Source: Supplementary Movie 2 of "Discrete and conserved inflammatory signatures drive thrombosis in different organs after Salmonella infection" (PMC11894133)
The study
The authors infect mice with an attenuated Salmonella Typhimurium strain (SL3261, ΔaroA) and study how blood clotting relates to inflammation in the spleen and liver, using tissue sections, flow cytometry and imaging in living mice.

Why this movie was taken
It is part of the intravital imaging of blood and immune cells in the spleen; a non-infected spleen was filmed for comparison. This is an anaesthetised C57BL/6 mouse, 24 h after intraperitoneal injection of 5 × 10^5 CFU of bacteria. The legend says the field contains a blood vessel in the spleen, but does not mark its outline. Antibodies were injected intravenously 30 min before imaging: red = CD49b (used to show platelets, though not specific to them), blue = Ly6G (neutrophils), grey/white = F4/80 (monocytic cells and macrophages). Single panel, Leica SP8 microscope. The printed clock runs from 0 to about 6 min 44 s; about 62 distinct frames, so roughly 6.6 s apart (calculated). Scale bar 25 µm.

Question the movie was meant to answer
Where are the CD49b, Ly6G and F4/80 labelled cells in and around a splenic vessel one day after infection, and how do they move and lie relative to one another over several minutes?

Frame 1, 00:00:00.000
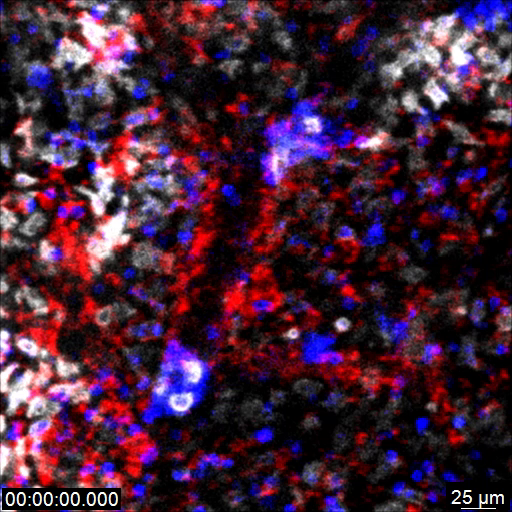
The spleen filters blood through its red pulp, where blood leaves small vessels, percolates past resident macrophages and drains back into the veins. F4/80 macrophages there clear old red cells and capture bacteria. Platelets and some neutrophils arrive with the blood and can be held when tissue is inflamed, but the red pulp also houses resident neutrophils without any infection (PMC8089477), so their presence alone does not show recruitment. One day after attenuated Salmonella was given, the movie asks whether these cells flow past, crawl or stay together. Because the antibodies were given intravenously, they favour cells that blood can reach.

At this moment the tissue is densely populated by all three labels. Strips of CD49b signal flank a dark channel about 25–30 µm wide, probably the vessel lumen, though its outline is unmarked. Each strip is a row of patches extending over tens of micrometres, far larger than single platelets, so it may be platelet aggregates, but NK cells also carry CD49b. Many Ly6G spots, about 8–10 µm across, fit single neutrophils scattered through the tissue. Others merge into masses up to about 60 µm long near both ends of the channel; in one, F4/80 rings sit within Ly6G signal, suggesting neutrophils packed around macrophages, or macrophages that took up neutrophil material. Bright F4/80 cells cluster in patches beside CD49b deposits, probably red pulp. One frame cannot show whether any contact is stable.

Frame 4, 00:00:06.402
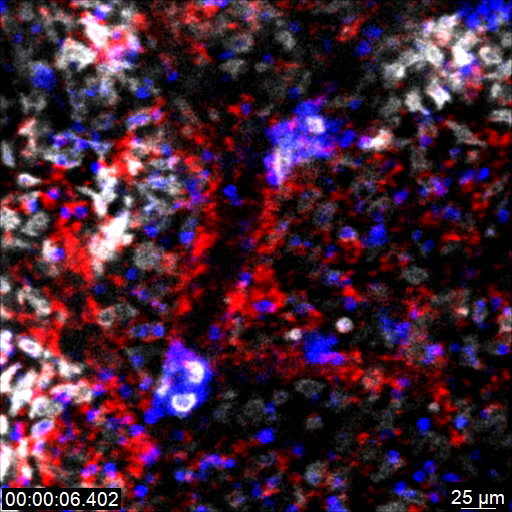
Over these 6 s the labelled cells hold their places, so most are retained in the tissue rather than carried by blood. Nearly every Ly6G spot, F4/80 cell and CD49b strip can be matched to its earlier self. The whole field shifts together by only about 2 µm, probably from breathing or drift, so this is not migration.

The most telling cell is the neutrophil within the dark channel. Free-flowing blood would normally carry a cell out of view between frames, yet this one stays and moves only with the tissue. It is probably adherent, unless flow here is very slow or the channel is not open lumen at this depth.

The large Ly6G masses keep their outlines and enclosed F4/80 rings, and the CD49b strips stay in place, as expected of attached material. Crawling cannot be excluded: at the roughly 10 µm/min typical of neutrophils in other tissues, a cell would advance only about 1 µm in this interval.

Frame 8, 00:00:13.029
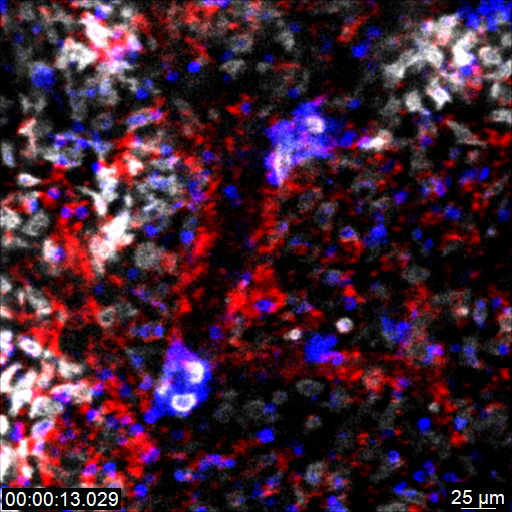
At least one neutrophil enters this otherwise fixed population: a round Ly6G cell about 9 µm across now lies beyond the upper end of the dark channel, where none was visible 6.6 s earlier. Nearby Ly6G and F4/80 cells keep their positions and appearance, so a shift of the focal plane is an unlikely cause. Crawling at the roughly 10 µm/min seen elsewhere would cover only about 1 µm, so blood probably delivered the cell, although it could also have come from just above or below the imaged plane. Its compact outline suggests slow movement while it was scanned. Whether it has been captured or is only passing needs later frames.

The channel neutrophil remains in place through a third frame, strengthening the case for adhesion, though it does not rule out very slow flow. The large neutrophil–F4/80 masses and flanking CD49b strips also persist, with no visible growth or dispersal.

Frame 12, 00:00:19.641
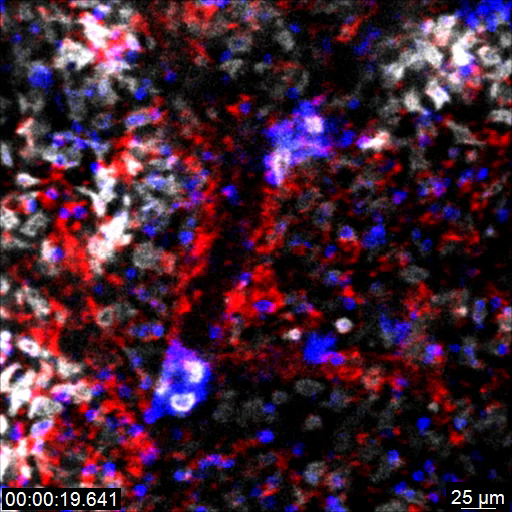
The neutrophil that appeared beyond the upper end of the channel has already gone, so it was a brief visitor rather than a captured cell. It was visible in only one frame, while a fainter Ly6G cell about 15 µm away and the surrounding F4/80 cells stayed put. Crawling at typical neutrophil speeds would have left it within a few micrometres, so blood probably carried it off, perhaps after a short pause. Passage above or below the imaged plane would look the same. Another compact Ly6G spot, beside the F4/80 patch farther from the channel, has given way to weaker, diffuse signal and may also have left the plane.

The channel neutrophil persists through a fourth frame. It now shows some CD49b signal at one edge, which could be a bound platelet, but this is too small to separate from flicker. The neutrophil–F4/80 masses and CD49b strips remain in place, so a small mobile population seems to exchange past a largely retained one.

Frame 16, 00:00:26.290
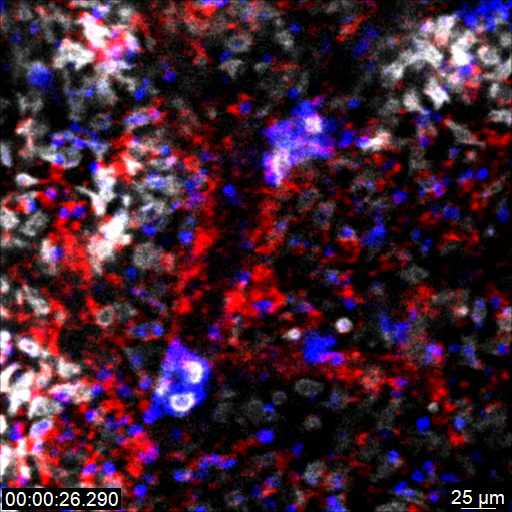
The retained population stays in place and nothing clearly arrives or leaves, which fits most of these neutrophils, macrophages and CD49b-positive structures being held in the tissue. The channel neutrophil is now in its fifth frame, about 26 s in the same place, so adhesion is increasingly likely. The CD49b signal at its edge has gone, so that earlier hint of a bound platelet was either a brief contact or flicker.

A second Ly6G cell, near the lower end of the channel beside the large neutrophil–F4/80 mass, has also held its place and now overlaps more with CD49b signal, while its own Ly6G signal is little changed. A platelet may be passing or touching it, though one frame cannot separate that from noise. The faint CD49b haze inside the channel behaves differently from the flanking strips: its specks differ from frame to frame while the strips repeat the same pattern, as expected if platelets pass through the lumen faster than it is scanned. The flanking CD49b strips and both large masses show no net growth or loss.

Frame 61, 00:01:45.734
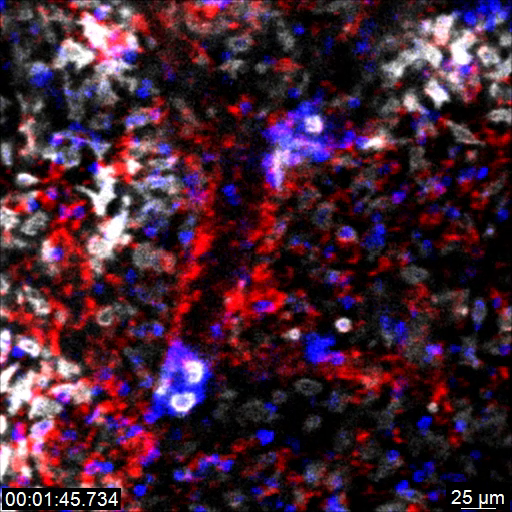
The macrophages stay anchored for another 79 s, and so do most neutrophils, while CD49b material thins in one place between them, so the platelet-type compartment is rearranging within a largely fixed framework. At about 10 µm/min, a neutrophil crawling steadily would have advanced some 13 µm, yet the channel neutrophil and many Ly6G cells keep their places among the F4/80 cells. This makes firm adhesion or arrest more likely than migration. The two large neutrophil–F4/80 masses also persist without clear growth.

In the F4/80-rich area beside the channel, a broad CD49b patch loses about 30% of its signal and becomes a looser network, mostly over the half minute after 1:06, while the adjacent macrophages remain. The CD49b strip on that side of the channel does not change with it, so there is no sign that the lost material collects along the presumed wall. Platelets may have detached and left with the blood, or CD49b-positive cells may have moved out of the plane. The neutrophil near the channel's lower end had a stronger CD49b overlap at 0:39 that faded by 0:52, so that contact lasted only seconds.

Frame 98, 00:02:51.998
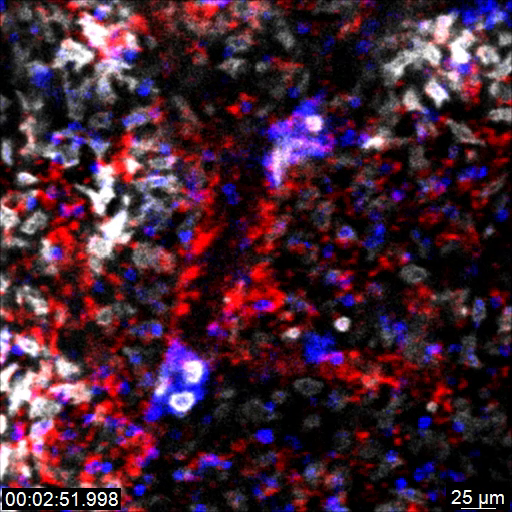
The arrested neutrophil population holds for a further 66 s while platelet-type contacts on single neutrophils start and stop, so retention and platelet-scale turnover seem to coexist. The channel neutrophil has stayed put for almost three minutes, time for a typical crawling cell to cover nearly 30 µm, which strongly favours firm adhesion or a non-flowing plane. The lower neutrophil–F4/80 mass is unchanged. The upper one shows slightly more F4/80 and CD49b overlap, but without expanding, so a slight focus change may explain it.

The clearest event is on the neutrophil near the channel's lower end. Between 2:19 and 2:25 a CD49b spot appears against it, covers part of the cell, and is still strong at 2:52. Its arrival within one 6.6 s interval fits a platelet or small aggregate being caught from passing blood, though platelet identity is unproven. A CD49b cap on another neutrophil, on the far side of the channel beside the upper mass, persisted for much of the interval and is now weak, as expected of a temporary contact. The CD49b strips along the channel keep the same row of separate patches, so they behave as attached material and not as a growing clot.

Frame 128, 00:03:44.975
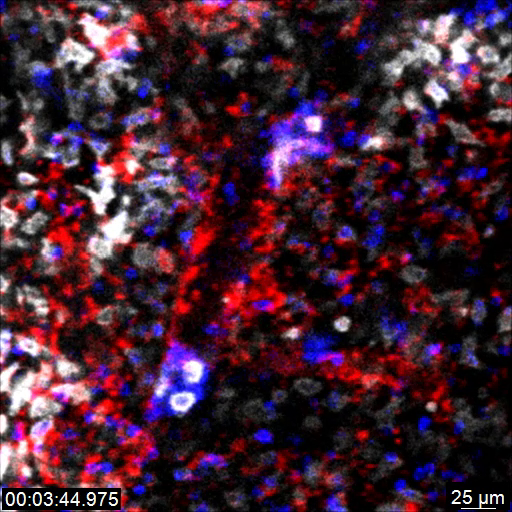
The neutrophils and macrophages remain arrested while CD49b material leaves one site and arrives at another nearby. The channel neutrophil stays put at 3 min 45 s, and both neutrophil–F4/80 masses keep their outlines, with no clear further recruitment. The main CD49b patches along the F4/80-rich side also keep their places for these 53 s.

The CD49b contact on the neutrophil near the channel's lower end holds until 3:31 and is gone by 3:38. It therefore lasted just over a minute and ended within one frame, which fits a platelet or small aggregate letting go better than a gradual focus change. Over the same seconds, a new CD49b patch about 10 µm across appears on the other side of the channel, between a ring-shaped F4/80 cell and a dim F4/80 cell beside the lower mass. Platelets may have lodged there, or a CD49b-positive cell such as an NK cell may have entered the plane; no transfer from the neutrophil is visible. By contrast, CD49b signal stays against another dim F4/80 cell beside the channel, as it has since the first frame, so this is a lasting neighbour and not a passing contact.

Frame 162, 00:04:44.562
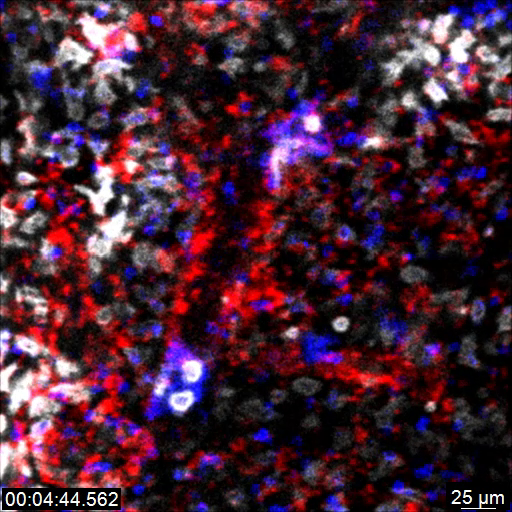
The retained neutrophils and macrophages show almost no net movement over another minute, but CD49b material is building up locally among them. The patch that appeared between the ring-shaped F4/80 cell and the dim F4/80 cell near the lower mass stays in the same place through the interval and is larger at its end, so it is not a passing aggregate. Platelets may be adding to a deposit between two macrophages, or a CD49b-positive cell may be settling there. The channel neutrophil is still in place at 4 min 45 s, both neutrophil–F4/80 masses keep their general outlines, and the CD49b patches flanking the channel persist without moving inward.

The CD49b signal against the other dim F4/80 cell, present since the first frame, has now lasted the whole 4 min 45 s without shrinking or moving inward, so there is no sign of engulfment. Because it is about 10 µm across, it may be a neighbouring CD49b-positive cell, such as an NK cell, and not platelets.

A compact Ly6G cell appears beyond the channel's upper end, near an F4/80 cluster, only in the latest frame. It may be another neutrophil in passage, but its arrest cannot yet be judged.

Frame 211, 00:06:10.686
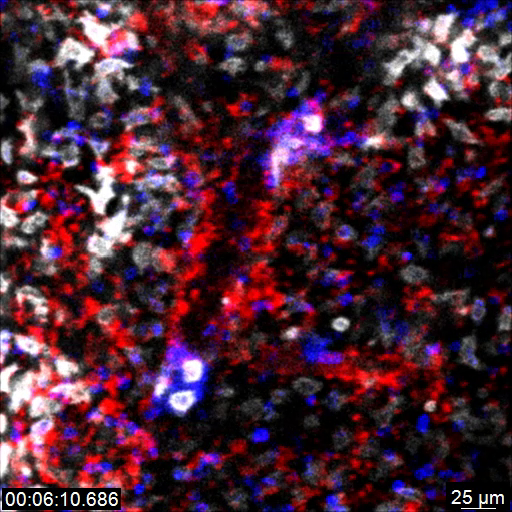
The CD49b deposit between the macrophages near the lower mass expands further, so growth is concentrated at this site while most cells around it hold still for another 86 s. It enlarges within seconds of 4:44, then over about the next 45 s spreads to the underside of the ring-shaped F4/80 cell and bridges it to the dim F4/80 cell, about 20 µm in all. By 6:10 the expansion has slowed. Neither macrophage moves, so the CD49b-positive material comes to them, probably as platelets adding to a deposit, although NK cells moving in or a slow change of depth could contribute.

One neutrophil about 35 µm away creeps about 4 µm over this interval, roughly 3 µm/min, and gains CD49b overlap while the macrophages nearby stay put. A few neutrophils are therefore slowly motile. The channel neutrophil, by contrast, remains in place after more than six minutes, as expected of firm adhesion or a plane without flow. The visitor beyond the channel's upper end left within one frame, so it was not captured in this plane. The CD49b patches still flank the channel without closing it, but the faint CD49b haze between them has strengthened, from more passing platelets or a small depth change. The CD49b signal beside the other dim F4/80 cell has lasted since the first frame without being drawn inward, which favours a stable neighbour.

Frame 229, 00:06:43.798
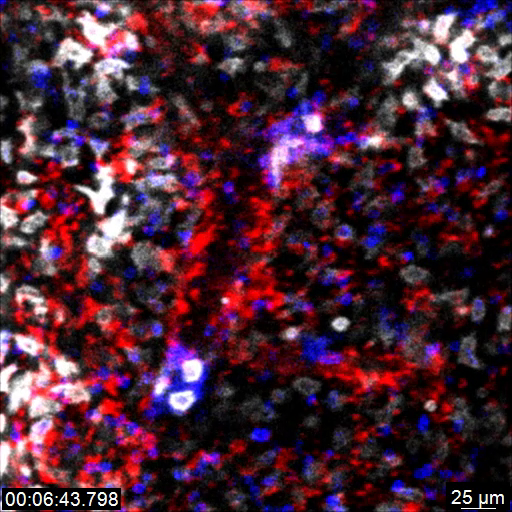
The neutrophils, macrophages and CD49b deposits stay in place through the last 33 s, so by the end the retained population still outweighs the mobile one. The channel neutrophil has now held its position for nearly 6 min 44 s, when steady crawling at about 10 µm/min would have carried it over 60 µm. It is probably firmly adherent, though a channel without flow remains possible. In the last frame it overlaps with CD49b signal, as it briefly did near the start, which may be another short platelet contact. Two much fainter Ly6G spots deeper in the channel flicker but keep their places, so it may hold other arrested cells slightly out of focus.

The CD49b deposit bridging the two F4/80 cells near the lower mass keeps its size, and the neutrophil that crept nearby has stopped and stays overlapped with CD49b. Both neutrophil–F4/80 masses keep their enclosed F4/80-positive cells, consistent with lasting clusters, while the CD49b patches flank the channel without growing across it. The CD49b signal beside the other dim F4/80 cell also persists. Durable association is therefore visible here, but whether infection causes it needs the uninfected movie, and whether these deposits are clots needs platelet-specific and fibrin markers.

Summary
Splenic red pulp slows blood and exposes it to macrophages. One day after infection, the labelled cells here formed a mostly stationary population with a few brief visitors, while CD49b material rearranged locally among them. A neutrophil in the channel, probably the vessel, held its place from 0:00 to 6:44 and was probably adherent. Others appeared beyond the channel for a single frame, at 0:13 and at 4:44. CD49b strips flanked the channel without closing it, although faint CD49b haze inside it strengthened in the second half. A broad CD49b patch in an F4/80-rich area lost about half its signal, mostly after 1:06, and a new deposit grew between two macrophages near the lower mass from 3:38. A CD49b spot attached to one neutrophil at 2:25 and left by 3:38. Ly6G masses enclosed F4/80 cells throughout. Their Ly6G dimmed, but so did neutrophil spots that stayed, by about a quarter, while F4/80 rose about 10%; bleaching plus a slow change of depth explains this without neutrophil loss.

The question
Partly answered. CD49b signal lies along both sides of the presumed vessel and in the surrounding pulp; Ly6G cells are scattered, with one clearly in the channel and others massed around F4/80 cells; F4/80 cells cluster mainly away from the channel. About three quarters of the neutrophil spots and 80% of the F4/80 cells visible at the start could be followed to the end, with typical net movement of only 1–2 µm, but a few neutrophils crept several micrometres. Macrophages seen mostly as sessile fit earlier imaging of mouse spleen (PMC9755845). CD49b specks inside the channel change between frames while the strips repeat, so some flow is likely. The uninfected movie also has CD49b clusters among F4/80 cells and lining dark channels, with specks changing within them, so that proximity is not specific to infection. It lasts only about 16 s, and the two may be displayed differently, so it cannot show whether long retention needs infection. The movie does not establish platelet identity, clotting or vessel wall position, and overlap in one plane cannot distinguish contact from uptake.

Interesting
First, strong CD49b signal near the lower mass appears as a patch about 10 µm across at 3:38, enlarges at about 4:44 and bridges two F4/80 cells over about 20 µm by about 5:30, then holds. Platelets may be collecting between macrophages, or NK cells may have entered the plane. Confidence is high for the growth of signal, low for its cause; CD41 or GPIb, NK1.1 and a fibrin probe in z-stacks would test it.

Second, a CD49b strand about 60 µm long, next to a separate Ly6G cluster away from the main channel, gradually brightens and becomes more continuous. It could be platelets lining a second vessel. Confidence is moderate that it becomes clearer, because a slow depth change could contribute, and low for the mechanism; an endothelial label and a plasma dye would help.

Third, one neutrophil shifts about 6 µm over the movie, mostly after 4:40, while the F4/80 cells around it do not move, and its CD49b overlap roughly triples from about 4:40 to the end. It may be creeping against a CD49b deposit. Confidence is high that the signal moved and moderate that it is one crawling cell; three-dimensional tracking would decide.

